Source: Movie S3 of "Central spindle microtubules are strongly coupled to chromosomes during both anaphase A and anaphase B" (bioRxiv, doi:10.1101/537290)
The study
The authors study anaphase in human mitotic spindles and in C. elegans mitotic and female meiotic spindles. They combine live imaging, marking of microtubules with light, laser cutting and electron tomography to ask how the microtubules lying between the separating chromosomes relate to chromosome and pole movement.

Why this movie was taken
It is the untreated reference for a comparison with embryos in which GPR-1/2, needed for pulling forces from the cell cortex, is knocked down by RNAi. It shows a wildtype C. elegans embryo in its first mitotic division, with no RNAi and no laser treatment. Microtubules are green (GFP::tubulin) and chromosomes magenta (the strain is not named in the caption; probably mCherry::histone). Single panel, spinning disk confocal, single z-plane. A clock in seconds is printed at top left, from 0 to 200 sec over 101 frames, so about 2 s apart. The image is 48 x 36 µm; no scale bar.

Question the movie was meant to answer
How do the chromosomes, the spindle poles and the spindle as a whole move during anaphase in an unperturbed embryo?

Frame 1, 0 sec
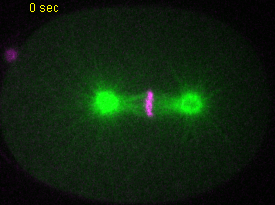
The one-cell C. elegans embryo is at metaphase, its sister chromatids still joined. The histone-marked chromosomes form a single narrow plate about 4.5 µm long, midway between two centrosomes roughly 15 µm apart. GFP::tubulin shows spindle microtubules running from each centrosome to the plate and sparse astral microtubules fanning into the cytoplasm. The posterior centrosome appears as a ring around a dimmer core, as expected where microtubules grow outward from the pericentriolar material; the anterior one looks filled, perhaps because this single plane cuts it differently.

The spindle already lies about 2 µm off the embryo's centre. The small histone-positive body at the opposite end is probably a polar body, which usually marks the anterior, so the shift is probably posterior. Other work attributes this to cortical GPR-1/2, which with LIN-5 anchors dynein that pulls on astral microtubules, more strongly at the posterior.

Once separase cuts cohesin, sisters can part through shortening of the chromosome-to-pole distance (anaphase A), separation of the poles (anaphase B), or outward push from microtubules between the chromosomes. This untreated embryo sets the reference for how much each distance changes, against which loss of cortical pulling can be judged.

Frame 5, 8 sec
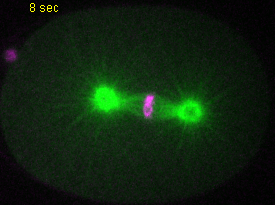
Sister chromatids are probably beginning to part as cortical pulling swings the spindle. The histone-marked plate thickens from about 1 to 1.5 µm, and from 6 sec a dim gap opens within one half, as expected once cohesin is cut. A tilted plate could mimic some thickening, but less easily an internal gap.

The centrosomes stay about 15 µm apart, so pole separation has not measurably begun and does not account for this first opening. The gap is too small to tell whether chromosome-to-pole shortening or outward push between the sisters makes it.

Meanwhile the spindle tilts about 8°: the posterior centrosome moves sideways about 1.4 µm, the anterior one only about 0.5 µm the other way. The plate tilts along, so the spindle turns as one connected body. Other work attributes such rocking to GPR-1/2-dependent dynein engaging astral microtubules, more strongly at the posterior; this movement is consistent with that but does not test it.

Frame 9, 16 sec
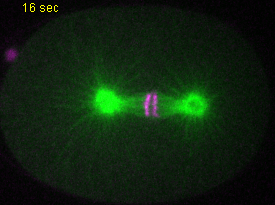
Anaphase has clearly begun: the sister chromatids come apart along the whole plate. The gap, still limited to one half at 10 sec, runs the full length by 12 sec, and by 16 sec two nearly parallel histone-marked sheets lie about 1.3 µm apart. This confirms the opening suspected at 8 sec. *C. elegans* chromosomes are holocentric, attaching along their length, which probably helps the sisters part as flat sheets.

The centrosomes are about 15.2 µm apart, at most a few tenths of a micron more, so the sisters have so far outpaced the poles. Slight chromosome-to-pole shortening could contribute, as could outward push from between the sisters; GFP::tubulin there is too faint to decide.

The spindle swings back by about 7°, the posterior centrosome again moving sideways most (about 1.3 versus 0.5 µm). This reversal supports rocking rather than a one-way turn. Both centrosomes and the chromosomes also shift slightly posteriorly, consistent with stronger posterior cortical pull.

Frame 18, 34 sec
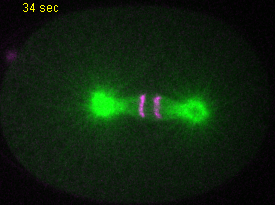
The embryo moves into anaphase B, but the sister chromatids still part faster than the poles. The gap between the histone-marked sheets' midlines widens steadily from about 1.3 to 2.6 µm, roughly 0.08 µm/s, while centrosome spacing grows by only about 0.8 µm, to about 16.2 µm. The remaining half micron comes from each sheet moving about 0.3 µm closer to its own pole, from roughly 7.1 to 6.8 µm. A small chromosome-to-pole shortening therefore adds to pole separation. Other work in this embryo also reports poleward chromosome movement in the first 50 s of anaphase (PMC12621997).

Cortical pull could move the poles and carry the chromosomes along, while microtubules between the sisters could push both outward. GFP::tubulin there is weak but present, so the images do not separate these.

Most of the lengthening comes from the anterior pole moving about 0.7 µm anteriorly; the posterior shift noted at 16 sec has not continued. From about 22 sec the spindle drifts sideways and tilts again by about 4°, the posterior centrosome moving more, so rocking continues alongside elongation.

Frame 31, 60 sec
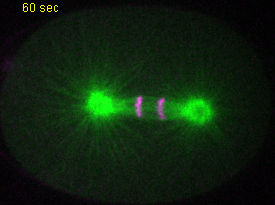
The spindle continues in anaphase B, with the sister chromatids carried apart at the pace of the poles. The gap between the histone-marked sheets widens from about 2.7 to 3.9 µm (about 0.045 µm/s, slower than before) and centrosome spacing grows by about 1.2 µm to just over 17 µm. Each sheet stays about 6.6 to 6.8 µm from its pole, so chromosome-to-pole shortening adds little. Both poles now contribute similarly, in contrast to the mainly anterior movement before 34 sec.

Rocking grows, then reverses: tilt reaches about 9° near 52 sec and returns to about 4° by 60 sec, the centrosomes moving sideways in opposite directions. Astral microtubules become more distinct, especially around the anterior centrosome, and some extend far toward the cortex, where dynein could pull them.

Faint GFP::tubulin strands bridge the parting sheets, so a physical link persists between the halves. It could push, transmit force or restrain separation; matched pole and chromosome movement alone cannot tell which.

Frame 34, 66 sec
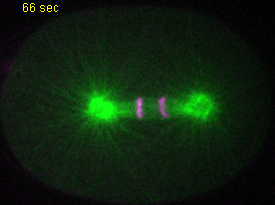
The spindle continues its return swing and passes through the embryo's long axis, while elongation is barely measurable. It turns about 6°, from 4° of tilt on one side to about 1° on the other, nearly level at 64 sec. Each centrosome moves about 0.9 µm sideways in opposite directions, so the anterior pole now swings as much as the posterior one, unlike in the early tilts. Overshooting the axis fits an oscillation in which pull alternates between opposite cortical sides, rather than simple recentring.

The chromosome sheets edge apart by about 0.2 µm, to roughly 4.1 µm, while the centrosomes stay near 17 µm apart. This could mean slight chromosome-to-pole shortening, but it is close to measurement error. The posterior sheet slants and bends, one edge leading toward its pole, perhaps because its attached microtubules pull unevenly as that pole swings. The posterior centrosome's ring becomes less regular; cortical forces might be deforming it, though a focus shift could look similar.

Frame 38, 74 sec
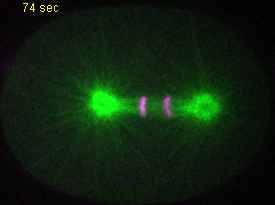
The whole spindle now travels toward the posterior while still lengthening slightly. The posterior centrosome and both histone-marked sheets move about 0.6 to 0.8 µm posteriorly, and the anterior centrosome about 0.3 µm, against an embryo outline that stays put. Even the anterior chromosomes are therefore carried away from their own end of the embryo, as expected if posterior cortical dynein outpulls the anterior side and the connected spindle transmits that force. Centrosome spacing reaches about 17.5 µm and the sheet gap about 4.3 µm, so anaphase B continues slowly, with chromosome-to-pole distances nearly constant.

Rocking reverses unequally: the anterior centrosome swings back about 1 µm sideways while the posterior one hardly moves, turning the spindle about 3°. The posterior sheet now curves with both edges toward its pole; its centre may be held back by links to the other half.

A small dim core appears in the anterior centrosome, supporting the suggestion that its earlier filled look came from the imaging plane.

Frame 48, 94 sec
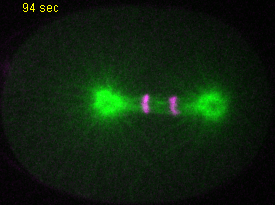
The spindle keeps elongating slowly while its rocking weakens, and its posterior travel pauses before resuming. Until about 84 sec both histone-marked sheets drift 0.3 to 0.5 µm back anteriorly; then sheets and centrosomes all move roughly 1 to 1.3 µm posteriorly within 10 s. This shared reversal suggests that the balance of cortical pull fluctuates, with the connected spindle passing it to the chromosomes.

The sister sheets reach about 4.9 µm apart and the centrosomes about 18 µm, each gaining around 0.5 µm. Chromosome-to-pole distances stay near 6.5 to 6.8 µm, so anaphase B still accounts for essentially all of the separation, now at about 0.03 µm/s.

Tilt rises to about 4.5° by 80 to 84 sec and falls below 2° by 94 sec, half the earlier peak, so the oscillation may be damping. A distinct GFP::tubulin streak appears between the sheets, probably a microtubule bundle, though a slight focus change could reveal it. The posterior centrosome's ring is regular again, so its earlier distortion did not last.

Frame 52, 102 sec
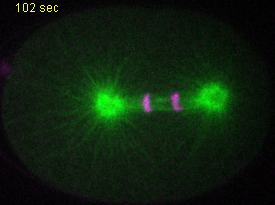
The spindle rocks again while anaphase B has slowed to barely measurable. After a quiet start, from about 98 sec the posterior centrosome swings sideways by roughly 1 µm in 4 s; the anterior one follows the opposite way by only about 0.4 µm, mostly after 100 sec. The spindle goes from about 1° on one side of the long axis to 4° on the other, so my suggestion at 94 sec that the oscillation was damping is now less certain. The posterior lead is consistent with stronger cortical pull there.

The sister sheets are now about 5.0 µm apart and the centrosomes just over 18 µm, each gaining only 0.1 to 0.2 µm, with chromosome-to-pole distances unchanged. Posterior travel nearly stops after 98 sec.

One edge of the posterior sheet, on the side its centrosome swings away from, hooks further poleward, probably through uneven tension. Faint GFP::tubulin persists between the sheets. Long astral microtubules stand out around the anterior centrosome, some running far toward the anterior cortex, though focus could contribute.

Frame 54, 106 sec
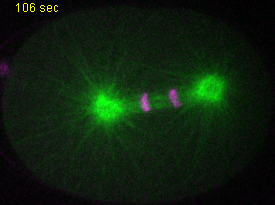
The spindle makes its largest rocking swing so far, with almost no further elongation. The posterior centrosome moves sideways about 1.5 µm in 4 s and the anterior one about 0.6 µm the opposite way, taking tilt steadily from about 4° to just over 10°. This slightly exceeds the earlier 9° peak, so my suggestion at 94 sec of damping was wrong. The posterior lead fits stronger cortical pull there, probably by dynein on astral microtubules.

The centrosomes stay just over 18 µm apart and the sister sheets about 5.1 µm, changes within measurement error. Strong sideways movement therefore need not bring measurable pole separation. Posterior travel has also stopped; the sheets drift about 0.3 µm anteriorly.

Both sheets turn with the spindle, so the halves remain mechanically coupled. GFP::tubulin between them now resolves into two faint strands, probably microtubule bundles, which could provide part of that link. The posterior sheet's hooked edge straightens somewhat, so the bend was at least partly reversible.

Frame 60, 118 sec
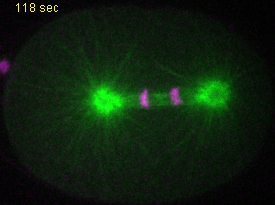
The spindle reaches its widest rocking angle, then swings back quickly as slow elongation resumes. Tilt rises to about 13° at 110 to 112 sec, mainly because the posterior centrosome moves sideways another 1 µm; it then falls to about 3° by 118 sec. The posterior centrosome returns about 1.9 µm and the anterior one about 1.4 µm the opposite way, so both poles take part. The fast reversal suggests net cortical pull switched sides, although elastic recoil of bent microtubules could help.

During the return, the posterior pole also moves about 0.6 µm posteriorly. Centrosome spacing reaches about 18.7 µm and the sheet gap about 5.5 µm, with chromosome-to-pole distances nearly unchanged, so anaphase B has not ended. GFP::tubulin strands still span the gap and turn with the sheets.

The posterior sheet's edge stays hooked poleward even as its centrosome swings toward that side, so swing direction alone does not explain the bend, as I suggested at 102 sec. That centrosome's ring looks broader and more open, possibly from early loosening of pericentriolar material or a focus shift.

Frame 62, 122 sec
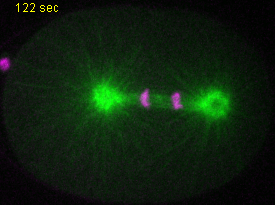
The spindle swings straight through the embryo's long axis, led by the posterior centrosome, while elongation nearly pauses. Tilt goes from about 3° on one side to level at 120 sec and about 3.5° on the other. The posterior centrosome moves sideways about 1.8 µm, without slowing as it crosses the axis; the anterior one moves only about 0.5 µm the opposite way. Inertia is negligible at this scale, so the overshoot needs continuing force. Elastic recoil towards the axis, which I suggested at 118 sec, is therefore insufficient alone. Net cortical pull towards the new side is more likely, and straight astral microtubules do extend that way from the posterior centrosome.

The sister sheets stay about 5.5 µm apart and the centrosomes gain at most a few tenths of a micron. Faint GFP::tubulin still spans the gap. The posterior sheet keeps its poleward hook, while the middle of the anterior sheet bows towards its pole, so the two sheets bend differently. The posterior centrosome shows a clear ring again, but remains broad.

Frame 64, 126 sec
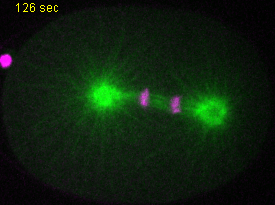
The spindle keeps rocking to the side it crossed into at 122 sec, still led by the posterior pole, but the swing slows and brings no measurable elongation. Tilt grows from about 4° to 8.5°. The posterior centrosome moves sideways about 1.2 µm in 4 s, roughly 0.3 µm/s compared with 0.45 µm/s before, and the anterior one only about 0.3 µm the opposite way. Continued movement away from the axis supports sustained net cortical pull. The slowing could mean that dynein is detaching or that centring forces are growing, but the images do not separate these.

The centrosomes stay about 19 µm apart and the sister sheets about 5.6 µm. The posterior centrosome shifts about 0.5 µm anteriorly, more than rotation alone would give, so posterior travel has paused.

Two GFP::tubulin strands resolve between the sheets and turn with them, so the link persists. The anterior sheet's bow and the posterior hook both lessen, suggesting reversible bending. The posterior centrosome's ring becomes less crisp, through remodelling or focus.

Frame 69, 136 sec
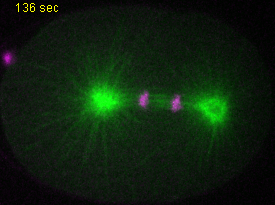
The spindle's swing stalls and then reverses, this time led by the anterior pole. Tilt holds near 9° until about 130 sec, then falls to about 5° by 136 sec. The anterior centrosome moves sideways about 0.8 µm and the posterior one returns only about 0.5 µm. Long, straight astral microtubules extend from the anterior centrosome on the side it moves toward, consistent with cortical pull there, although a focus change could help reveal them.

Anaphase B advances little: between about 130 and 134 sec the posterior centrosome moves about 0.4 µm posteriorly, bringing pole spacing to about 19.3 µm and the sheet gap to about 5.7 µm. Two GFP::tubulin strands still span the gap.

The posterior centrosome's ring becomes angular around a larger dim core, with one corner facing the chromosomes and another continuing into straight astral microtubules toward the lateral cortex. Opposing pulls are probably deforming loosening pericentriolar material; other work in this embryo shows that cortical pulling forces deform and fragment it late in mitosis (PMC5829501). This strengthens the remodelling reading over focus alone.

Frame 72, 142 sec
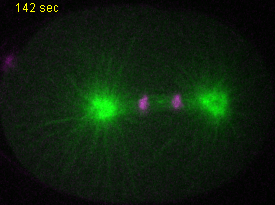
The spindle swings back through the embryo's long axis with both poles now taking nearly equal part, unlike the posterior-led swings from 98 to 126 sec. Tilt falls from about 5° to level near 140 sec and reaches about 3° on the other side by 142 sec. The anterior centrosome moves sideways steadily by about 1.4 µm, the posterior one about 1.1 µm the opposite way.

A long GFP::tubulin fibre extends toward the cortex on the side the anterior centrosome approaches, while the straight fibres at the posterior centrosome's corner fade as it moves away from that side. This fits pull switching sides, but the dimming polar body suggests a slight focus change.

Pole spacing stays near 19.3 µm and the sheet gap at 5.7 to 5.9 µm. Each sheet is now only a little over 2 µm long, against just over 4 µm for the metaphase plate. Most of this shortening was gradual, with the sheets thickening and their total histone signal steady until about 120 sec, so the chromosomes have probably packed sideways. The signal has since dropped by about a tenth to a fifth, so the plane may now also miss their edges. Faint GFP::tubulin still bridges them.

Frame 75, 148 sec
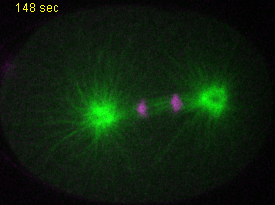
The spindle keeps rocking past the long axis, but the anterior pole now leads and the swing is slowing. Tilt grows from about 3° to 7.5°. The anterior centrosome moves sideways about 1.2 µm, its steps shrinking from roughly 0.6 to 0.3 µm per 2 s, while the posterior one shifts only about 0.4 µm the opposite way. Several long astral microtubules now stand out toward the cortex on the side the anterior centrosome approaches, where one was distinct before. This fits sustained cortical pull there, but the polar body keeps dimming, so a focus change could also reveal them.

Elongation barely advances: pole spacing is about 19.5 µm and the sheet gap about 6.0 µm, with each sheet still 6.6 to 6.9 µm from its pole. GFP::tubulin between the sheets resolves from a short streak into longer strands, again turning with them, so the microtubule link persists. The posterior centrosome's dim core becomes sharply outlined, its ring still angular, consistent with continued loosening of pericentriolar material.

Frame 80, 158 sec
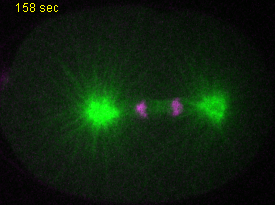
The spindle swings slowly back toward the long axis without crossing it, and barely lengthens. Tilt falls from about 8° to 2.5°; the posterior centrosome returns about 1.3 µm at a fairly steady 0.13 µm/s, far slower than the 0.45 µm/s near 120 sec, while the anterior one moves about 0.6 µm, mostly after 152 sec. Net cortical pull may be weakening, leaving centring or recoil to do more.

Pole spacing stays near 19.6 µm and the sheet gap near 6.1 µm, so anaphase B is close to a plateau. GFP::tubulin between the sheets now forms a more even band, probably bundles blurred together or a changed plane.

The cell surface begins to fold inward on one flank: from about 150 sec a dip nearly 1 µm deep lies just posterior to the middle of the sheet gap, while the opposite flank hardly moves. This is probably the contractile ring starting its furrow.

The posterior centrosome becomes triangular and its dim core fills in by about 154 sec, through further remodelling or focus. The polar body slides about 2 µm along the anterior surface. Its dimming, which I attributed to focus, could instead reflect rotation of the cortex, which other work reports as the first division begins, most strongly in compressed embryos (PMC6803361).

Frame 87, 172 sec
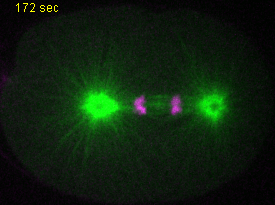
The spindle settles onto the embryo's long axis and holds within about 1° of it to 172 sec, while the furrow becomes clear on one flank. Tilt falls from about 2.5° to level by 164 sec, as the two centrosomes move sideways in opposite directions. Both poles then drift about 0.5 µm the same way, without the overshoot seen in earlier swings. This fits fading or better balanced cortical pull, with centring forces prevailing.

The dip on the flank deepens slightly, to about 1.1 µm, and shifts about 1 to 2 µm anteriorly until it lies over the middle of the sheet gap, where the midzone and the two asters would be expected to place the contractile ring. Other work shows that one side of the ring normally leads in this embryo (PMC12013513). Near the anterior tip, the surface beside the polar body also turns concave while the neighbouring cortex bulges, probably through contraction of the anterior cortex.

Anaphase B is at its plateau: pole spacing is about 19.8 µm and the sheet gap about 6.2 µm. GFP::tubulin strands resolve again between the sheets.

Long astral microtubules stand out on the side the anterior centrosome leaves, so visible fibres alone are a poor guide to net pull. The posterior ring reopens and the histone signal rises by about a quarter, so the filling-in at 154 sec was probably focus.

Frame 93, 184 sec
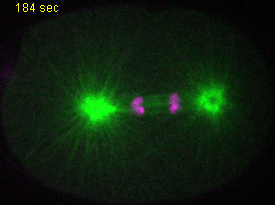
The spindle leaves the long axis again, so some net cortical pull persists. Tilt rises to about 3.5° by 180 to 182 sec and then nearly holds, with the posterior centrosome moving sideways about 1 µm and the anterior one about 0.5 µm the opposite way. At roughly 0.1 µm/s, this is much slower than the swings near 120 sec, consistent with weakened or better balanced pull.

The spindle also drifts 0.3 to 0.6 µm anteriorly, the anterior pole moving most. Pole spacing reaches about 20 µm and the sheet gap about 6.3 µm, so any elongation is close to measurement error and chromosome-to-pole shortening remains absent. GFP::tubulin strands still link the tilting sheets, though they blur by 184 sec.

The furrow on the flank stays about 1 µm deep but narrows into a sharper notch over the sheet gap. The contractile ring has therefore probably marked its site without yet drawing the membrane far in, and the opposite flank remains nearly smooth. The concave patch beside the polar body also persists.

The anterior core fills in while the posterior ring stays open, so the two do not always change together; remodelling or out-of-plane tilt could explain this.

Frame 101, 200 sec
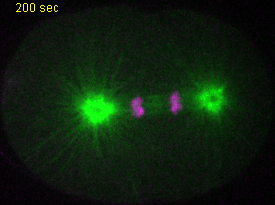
The spindle has almost stopped lengthening and now only tilts slowly. Tilt rises from about 4° to 5.5°, each centrosome moving sideways about 0.3 µm in opposite directions over 16 s, so net cortical pull is probably weak or nearly balanced. Pole spacing holds near 20 µm; the sheet gap, at about 6.5 µm, gains at most a few tenths of a micron. Faint GFP::tubulin strands still link the sheets.

The anterior centrosome rounds up as its chromosome-facing point retracts by 198 sec, and a dim core returns, consistent with less directed tension or a shifted plane. The furrow notch persists at about 1 µm over the sheet gap without deepening, so cytokinesis has probably begun on one side but ingression has not taken off. The polar body fades from view as the concave anterior surface beside it rounds out.

Overall, pole separation of a little over 5 µm accounts for most of the 6.5 µm sister separation. Chromosome-to-pole shortening supplied the rest, about 0.7 µm per side, half by 16 sec and half while the poles were already separating, ending by about 40 sec. The anterior distance later grew again by about 0.6 µm. This coupling fits cortical pulling transmitted through the spindle, but only perturbation can exclude midzone pushing.

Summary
The first mitotic spindle of the one-cell embryo behaves as one connected body, probably pulled through astral microtubules by cortical dynein. At 0 sec the chromosomes form one plate between centrosomes about 15 µm apart, already about 2 µm off centre. Sister chromatids part along their full length by 12 to 16 sec, before the poles measurably separate. Until about 40 sec they move slightly closer to their poles while the poles also begin to separate; anaphase B then dominates, slowing to a plateau from about 158 sec. At 200 sec the centrosomes are about 20 µm apart and the sister sheets about 6.5 µm, with GFP::tubulin strands still bridging them.

Meanwhile the spindle rocks: tilt peaks near 13° at 110 to 112 sec, reverses quickly, and later swings are smaller and slower. The spindle's midpoint moves about 2 µm posteriorly, lies furthest between about 98 and 122 sec, then returns by about half. From about 150 sec a one-sided furrow about 1 µm deep forms over the sheet gap and persists without deepening, probably the start of cytokinesis.

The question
The movie answers the descriptive question clearly, but the mechanism only partly. Comparing 0 with 200 sec, pole spacing grows by a little over 5 µm, roughly 3.5 µm from the posterior pole moving outward and 1.7 µm from the anterior one. Chromosome-to-pole distance falls by about 0.7 µm per side, half by 16 sec and the rest by about 40 sec; the first part is partly because each sister sheet starts off the plate's midline. It then changes little, except that the anterior distance grows by about 0.6 µm. Other work reports the same poleward then anti-poleward sequence in this embryo (PMC12621997). Rocking is strongest from 102 to 126 sec, whereas the posterior shift comes earlier, mainly at 66 to 74 and 84 to 98 sec.

In the study's companion GPR-1/2 RNAi embryo, rocking is absent and the poles separate by only about 2 µm. Its sisters nevertheless end about 5.8 µm apart, because chromosome-to-pole distance falls by 1.5 to 2 µm per side. GPR-1/2 is thus probably needed for the rocking and most pole separation, but not for most of the sister separation; midzone pushing remains possible. This is one embryo of each kind.

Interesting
1. Large rocking swings bring little elongation (102 to 126 sec), and the leading pole changes from posterior to anterior by 136 to 148 sec. Posterior pull may fade first, or anterior pull may rise late. The motion is clear, the cause uncertain. Tracking both poles in many embryos and cutting each aster at set times would test it.

2. The posterior centrosome broadens (118 sec), becomes angular (142 sec), then is smaller and rounder with a small core (200 sec). Loosening of pericentriolar material was therefore not simply progressive; elastic deformation under cortical pull is possible, since in other work it relaxes to a sphere when microtubules are removed (PMC5829501). Confidence is moderate to low in one plane. Imaging SPD-5 in 3D, with and without GPR-1/2, would help.

3. The chromosome sheets shorten from about 4 to 2.7 µm by 110 sec while thickening, with total histone signal steady, which suggests sideways packing. A further fall to about 2.2 µm at 142 sec, when the signal is lower, and recovery to about 3 µm at 200 sec probably include a plane change. At 200 sec they are about one and a half times as thick as the metaphase plate, perhaps through early decondensation. One posterior edge also hooks poleward (102 to 122 sec), perhaps through uneven tension. In the RNAi embryo most sheets stay near 4 µm long, so cortical force may help pack them; this is a guess. 3D histone imaging and midzone cutting would test it.

